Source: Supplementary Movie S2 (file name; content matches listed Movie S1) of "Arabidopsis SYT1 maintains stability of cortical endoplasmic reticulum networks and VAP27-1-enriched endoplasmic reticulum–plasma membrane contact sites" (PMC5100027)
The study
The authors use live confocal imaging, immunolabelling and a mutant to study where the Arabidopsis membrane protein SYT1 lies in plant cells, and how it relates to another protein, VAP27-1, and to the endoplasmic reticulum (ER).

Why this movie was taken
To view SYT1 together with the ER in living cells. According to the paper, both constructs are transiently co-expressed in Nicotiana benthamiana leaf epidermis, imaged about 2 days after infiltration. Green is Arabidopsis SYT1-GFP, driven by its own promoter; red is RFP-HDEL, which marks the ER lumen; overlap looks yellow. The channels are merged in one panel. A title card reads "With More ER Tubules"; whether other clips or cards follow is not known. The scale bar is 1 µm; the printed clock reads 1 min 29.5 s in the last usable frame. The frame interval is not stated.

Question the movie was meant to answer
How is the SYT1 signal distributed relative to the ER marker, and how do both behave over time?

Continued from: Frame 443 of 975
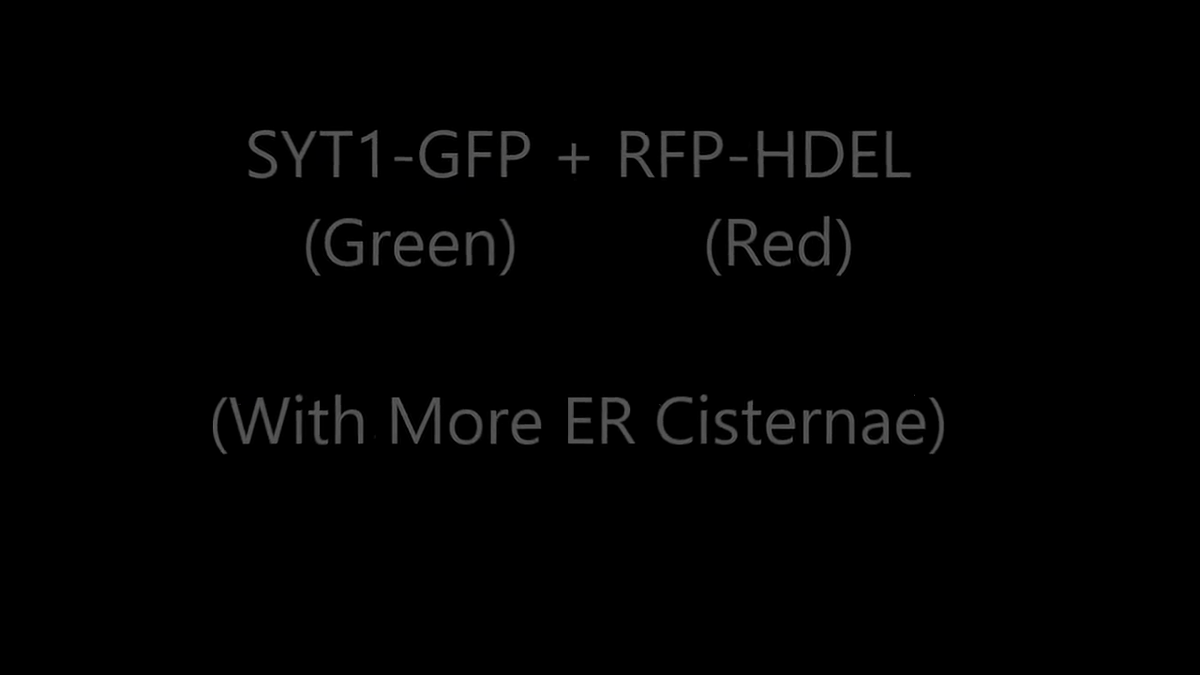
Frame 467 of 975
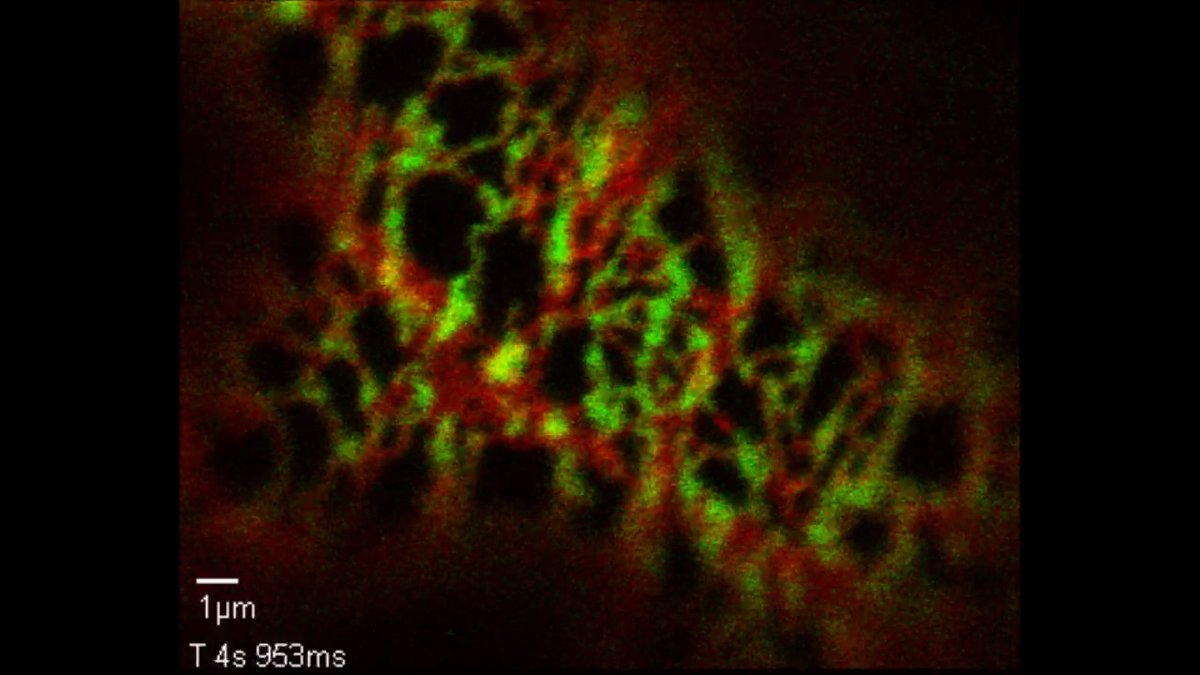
The cortical ER here mixes small lumen-rich sheets with a crowded mesh of fine tubules, and SYT1 is uneven across both. The restarted clock and new layout confirm a separate recording, so no tubules became cisternae. RFP-HDEL fills the sheet left of centre, while SYT1 is sparse over much of it and gathers in short patches, mostly beside gaps. The brightest patch carries both markers and lies at the sheet's margin, so curvature and contact sites both remain possible. Geometry alone would not readily explain such discrete patches.

In the first 5 s, this patch and the long SYT1 streak above it stay in place. Beside the streak, lumen-rich ER opens into strands with small gaps, and lumen broadens under the large round gap, while the sheet stays perforated by small holes that shift. Actin–myosin activity probably drives this. To the right, an elongated SYT1-bordered loop becomes more finely divided, so SYT1-rich tubules remodel too. One time step cannot establish anchoring.

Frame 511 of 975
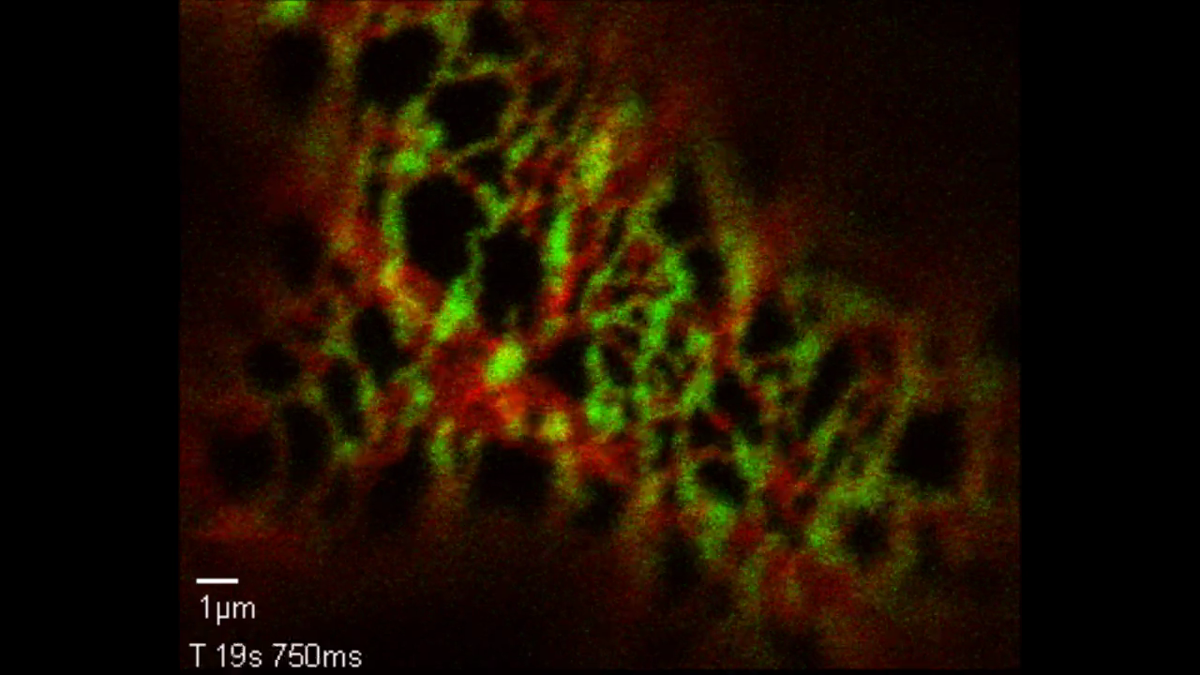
Lumen-rich ER is flowing and reshaping around SYT1 patches that barely move. Between 5 and 20 s the sheet's edge pushes into the neighbouring gap, turning it from a rounded opening into a smaller wedge. RFP-HDEL also strengthens below the brightest SYT1 patch and toward the sheet's lower right. Beside the long SYT1 streak, lumenal strands draw into a denser band by about 10–15 s, then show clearer separation by 20 s. Actin–myosin pulling probably drives these changes, although small focus shifts could alter brightness.

The brightest patch starts rich in both markers and ends SYT1-dominated, keeping its position as RFP-HDEL brightens just beneath it. SYT1 there is therefore not simply following the amount of ER lumen, which makes locally thick ER a weaker explanation. The streak and much of the fine SYT1-rich mesh also hold their layout. This supports anchoring, probably at the plasma membrane, but cannot show whether individual SYT1 molecules exchange within a patch.

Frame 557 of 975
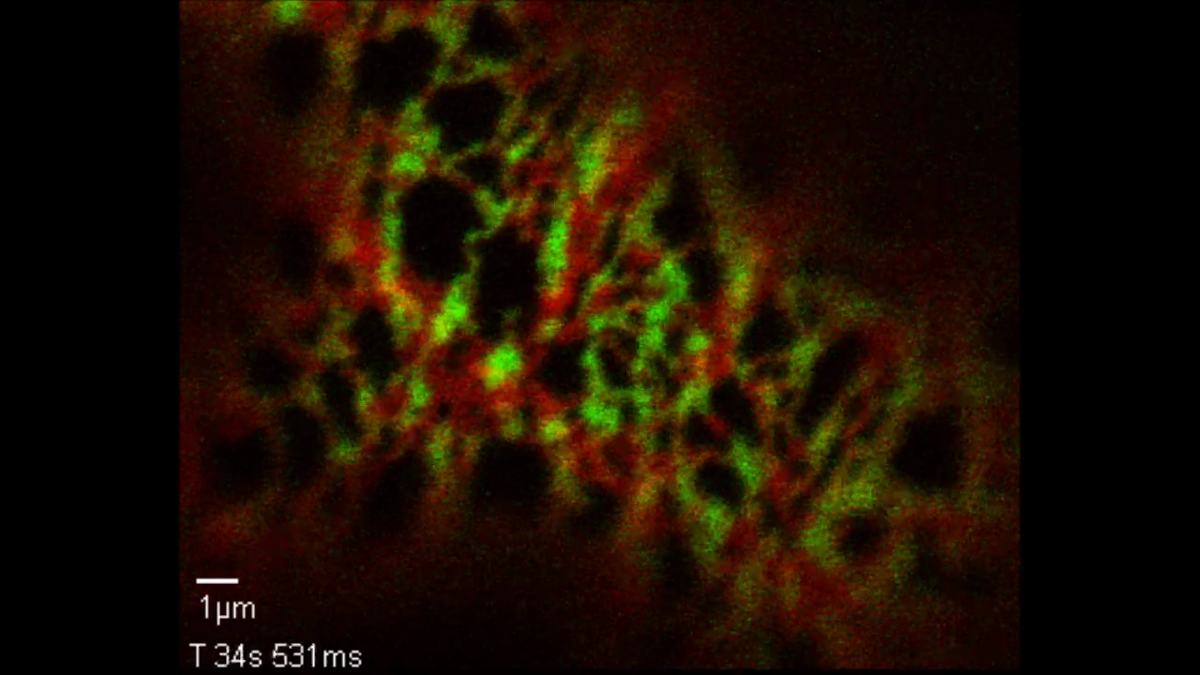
The lumen-rich sheet is loosening back toward a perforated network while its SYT1 patches stay put. RFP-HDEL around the brightest patch weakens by about 25 s, and by 35 s the sheet below it is patchy, with small gaps. The neighbouring opening rounds up as its pointed corner beside the patch fills in, but it does not enlarge: it shrinks from about 1.6 to 1.4 µm², so the sheet's edge holds its advance even as its interior thins. Over the same period, lumenal strands beside the long SYT1 streak merge into a broader band. This opposite change argues against uniform bleaching. Actin–myosin activity is probably redistributing ER, though a slight focus shift could contribute and direct transfer is not shown.

The brightest patch, the streak and the smaller spot at the sheet's lower margin keep their places. The brightest patch has now persisted while nearby lumen both rose and fell, which strengthens the case for anchoring. In the fine mesh, SYT1-bearing tubules still shift and some small openings change shape, so SYT1's presence alone does not immobilise the ER; firm anchoring is probably limited to its denser patches.

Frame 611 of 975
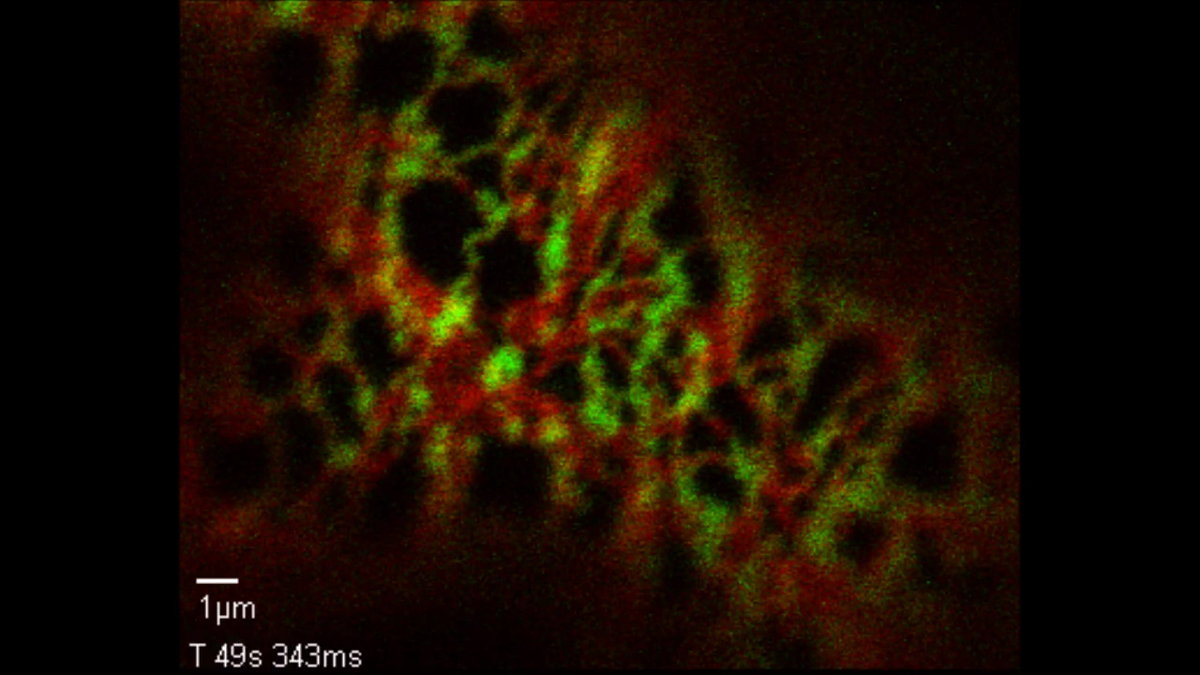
The ER sheet is refilling and spreading around its SYT1 patches, so its loosening was reversible. By 39 s RFP-HDEL is more continuous beside the brightest patch, and at 44 s it peaks just beneath it before dimming by 49 s. The neighbouring opening flattens, then lumen-rich strands cross it and leave only about 0.8 µm² open. Between 44 and 49 s, RFP-HDEL-rich ER also fills the lower end of the elongated gap above the patch, while the band beside the SYT1 streak becomes weaker and more stranded. Actin–myosin pulling probably drives this, although direct transfer between these places is not shown.

The brightest SYT1 patch lengthens and rounds up again but keeps its site, as does the patch under the large round gap, where RFP-HDEL overlap increases. The lower streak also stays, while its upper part becomes more mixed with lumen. SYT1 sites thus seem fixed in position but flexible in shape, as expected if a tethered membrane patch remains continuous with mobile ER.

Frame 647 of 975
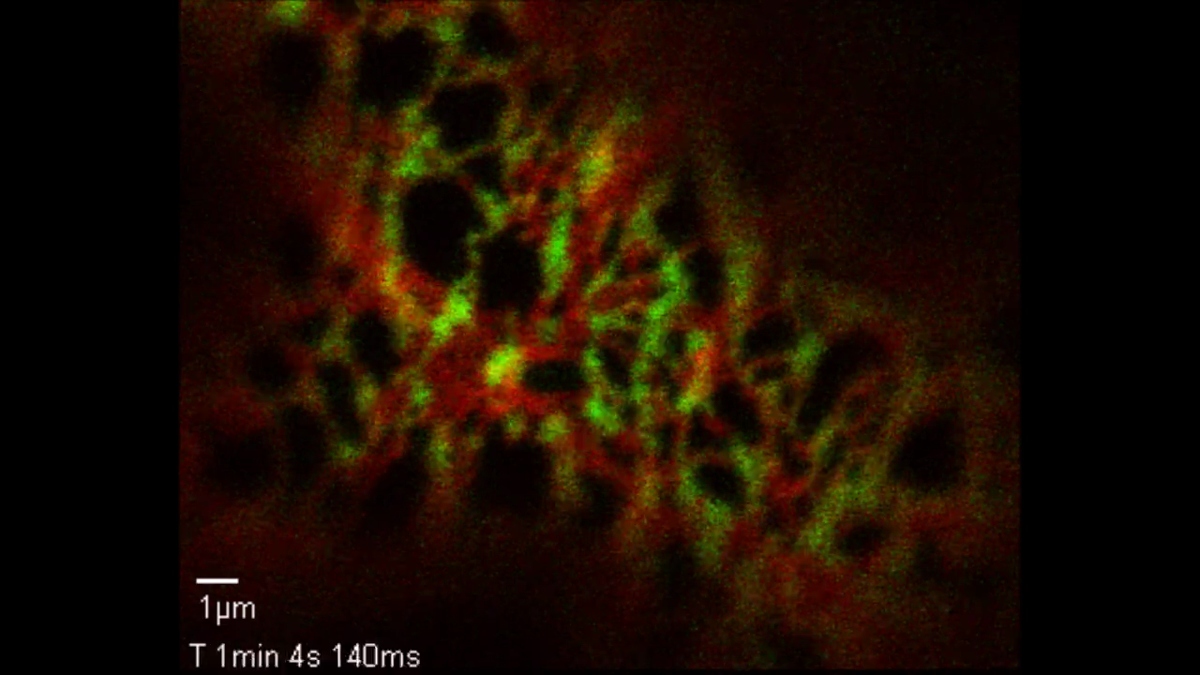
The cortical ER is remodelling around its brightest SYT1 patch again, and the neighbouring opening changes most. At 49 s lumen-rich strands narrowed it. From 54 s it partly reopens, and by 64 s it is a clean oval of about 1 µm² reaching the patch and framed by RFP-HDEL-rich ER, so the closure was partly undone but the opening stays smaller than before the strands crossed it. The lower end of the elongated gap above, filled by lumen at 49 s, has emptied again by 54 s. Actin–myosin pulling on the bordering ER probably drives this, though membrane tension could help round the opening.

Lumen also shifts in composition at the patch itself: SYT1 dominates at 54 s, but RFP-HDEL overlaps much of it by 64 s. This probably means lumen-rich ER has slid or swelled beneath a fixed site, not that SYT1 has left; a small focus change could add to it. RFP-HDEL beneath the large round gap rises at 59 s and falls by 64 s, while the SYT1 patch there stays.

The long streak and the kinked SYT1-bearing tubule between the two large gaps also keep their places, so stability is not confined to dense patches.

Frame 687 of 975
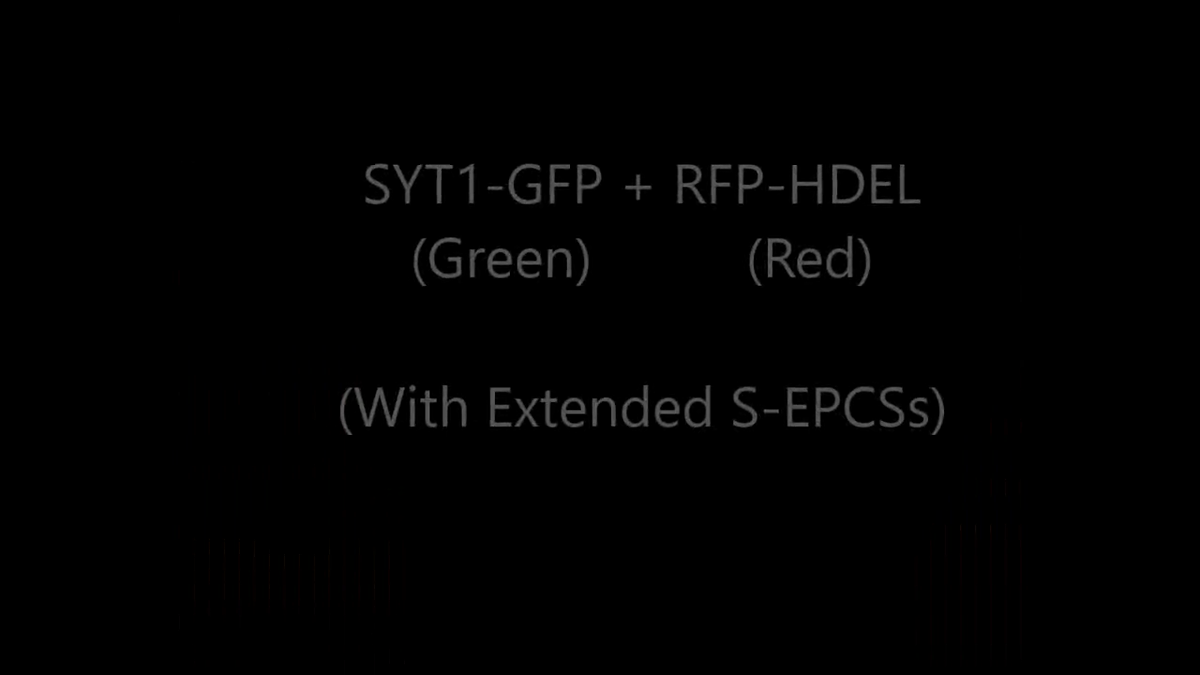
In its last 5 s on view, the cortical ER again seems to thicken around a fixed SYT1 patch. RFP-HDEL brightens beside and below the brightest patch by 69 s, making the sheet there more continuous. The patch keeps its site and its mixed signal, so lumen-rich ER probably still lies beneath it. The SYT1 patch under the large round gap and the long streak also stay. Part of the change is probably focus: in the same step SYT1 brightens by about a fifth or more over much of the outlying mesh but by well under a tenth at the centre, more than real SYT1 gain could explain in 5 s. The lumen-rich ER that appears near the small gaps at the left margin may have the same cause.

The new card, "With Extended S-EPCSs", uses the authors' term, probably SYT1-enriched ER–plasma membrane contact sites. It supports my reading of the patches but is not independent proof, because the plasma membrane is unlabelled. "Extended" probably means spatially large contacts, perhaps from higher SYT1 dose. If so, the coming region should show whether broader SYT1 areas hold more of the ER still.

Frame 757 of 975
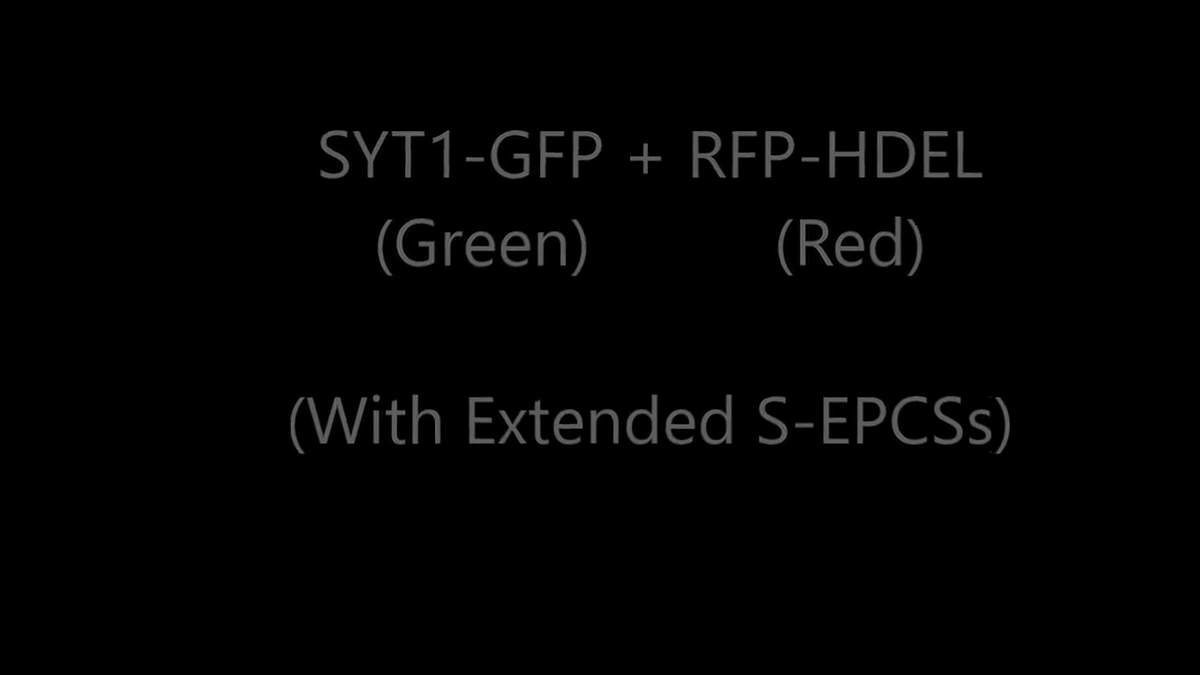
The ER and SYT1 stay out of view while the third title card comes up and fades, so this interval shows nothing about how either behaves and adds no biological time.

Broader SYT1 contacts would raise a question the smaller patches could not settle: why RFP-HDEL does not rise in step with SYT1, so that some SYT1-rich ER carries no more lumenal signal than ordinary ER. In animal cells, cortical ER held against the plasma membrane can form thin, elongated cisternae (PMC4406124), whose narrow lumen would hold little lumenal protein. If plant contacts do the same, an extended SYT1 area could look poor in RFP-HDEL while still being continuous ER, so weak overlap would not mean SYT1 had left the ER.

Two outcomes would be informative. If RFP-HDEL-rich ER moves along or beneath broad SYT1 areas that stay put, that would favour anchoring. If SYT1 areas deform along with the lumen, they would more likely be SYT1-rich ER that is only loosely held.

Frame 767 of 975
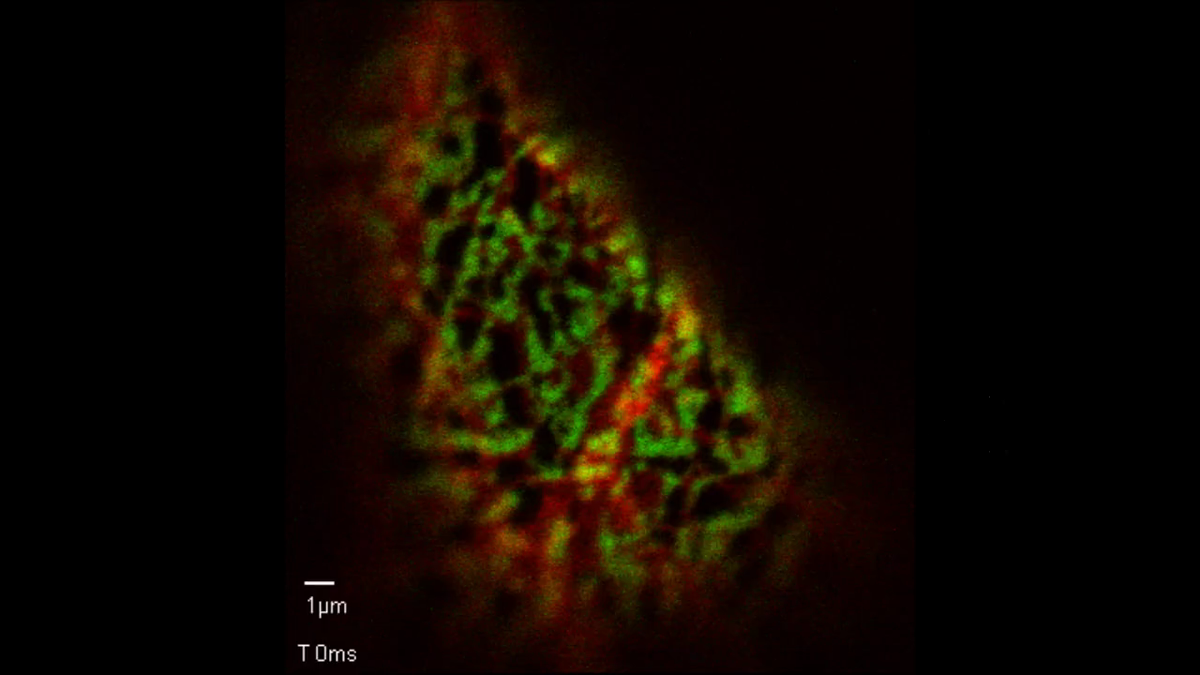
The cortical ER in this third region is dominated by SYT1, which forms an almost continuous mesh of thick bars and patches around small gaps, instead of the scattered patches seen before. The restarted clock and new layout mark a separate recording, so no earlier contacts grew into these. Higher SYT1 dose could explain the extent, but expression is not measured here.

RFP-HDEL looks faint in this mesh mainly beside a straight diagonal strand where lumen is several times brighter. Within the mesh it is still stronger on SYT1's bars than in the gaps, so these bars are ER with a lumen, unless some SYT1-GFP signal leaks into the RFP channel. ER flattened against the plasma membrane remains possible but is not shown. The strand is probably ER bundled along actin. Short SYT1 bars overlap it, especially at its lower end, so it probably runs beneath the SYT1 mesh. Toward the blurred margins, where the cortex probably curves out of focus, RFP-HDEL becomes relatively stronger, fitting deeper ER with fewer contacts.

One time point cannot show whether this mesh is anchored; the strand's movement past it will be the test.

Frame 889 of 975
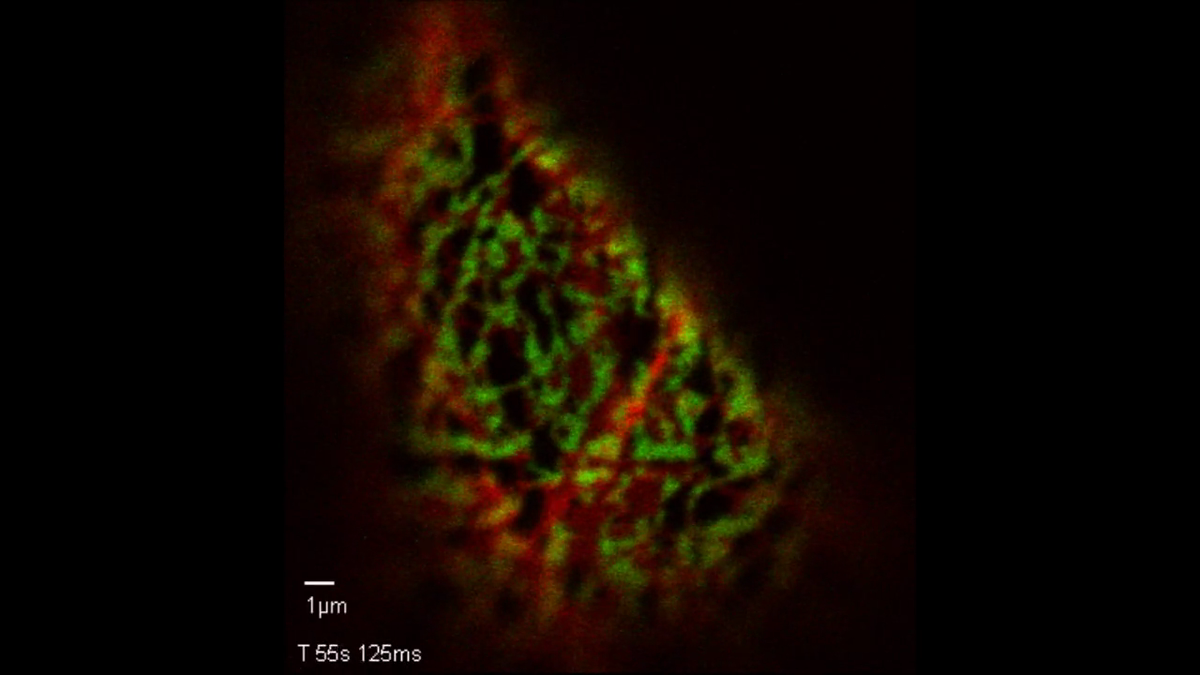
The extended SYT1 mesh holds its layout for 55 s while lumen-rich ER reshapes alongside and probably beneath it, the outcome I said would favour anchoring. The horizontal SYT1 bars, the comb-shaped patch beside the strand and the two short bars at its lower end all keep their places, with only small changes in outline.

The RFP-HDEL strand starts thick, withdraws from the cell edge by 7 s, narrows by about 28 s, extends straight back to the edge by 41 s, then thins and kinks by 55 s. Near its lower end, diffuse lumen forms a patch at 28–34 s and a distinct strand by 55 s. Actin–myosin sliding and lumenal flow probably drive this. The test is only partial, because the strand keeps its general track and never sweeps across the mesh.

Dim lumen also persists inside some SYT1-framed meshes, so not every gap lacks ER. SYT1's layout seems steadier here than in the tubular network, where focus drifted, but about as steady as in the cisterna-rich region, and the lumen is no calmer than before. Wider SYT1 coverage is therefore not shown to hold the ER more firmly.

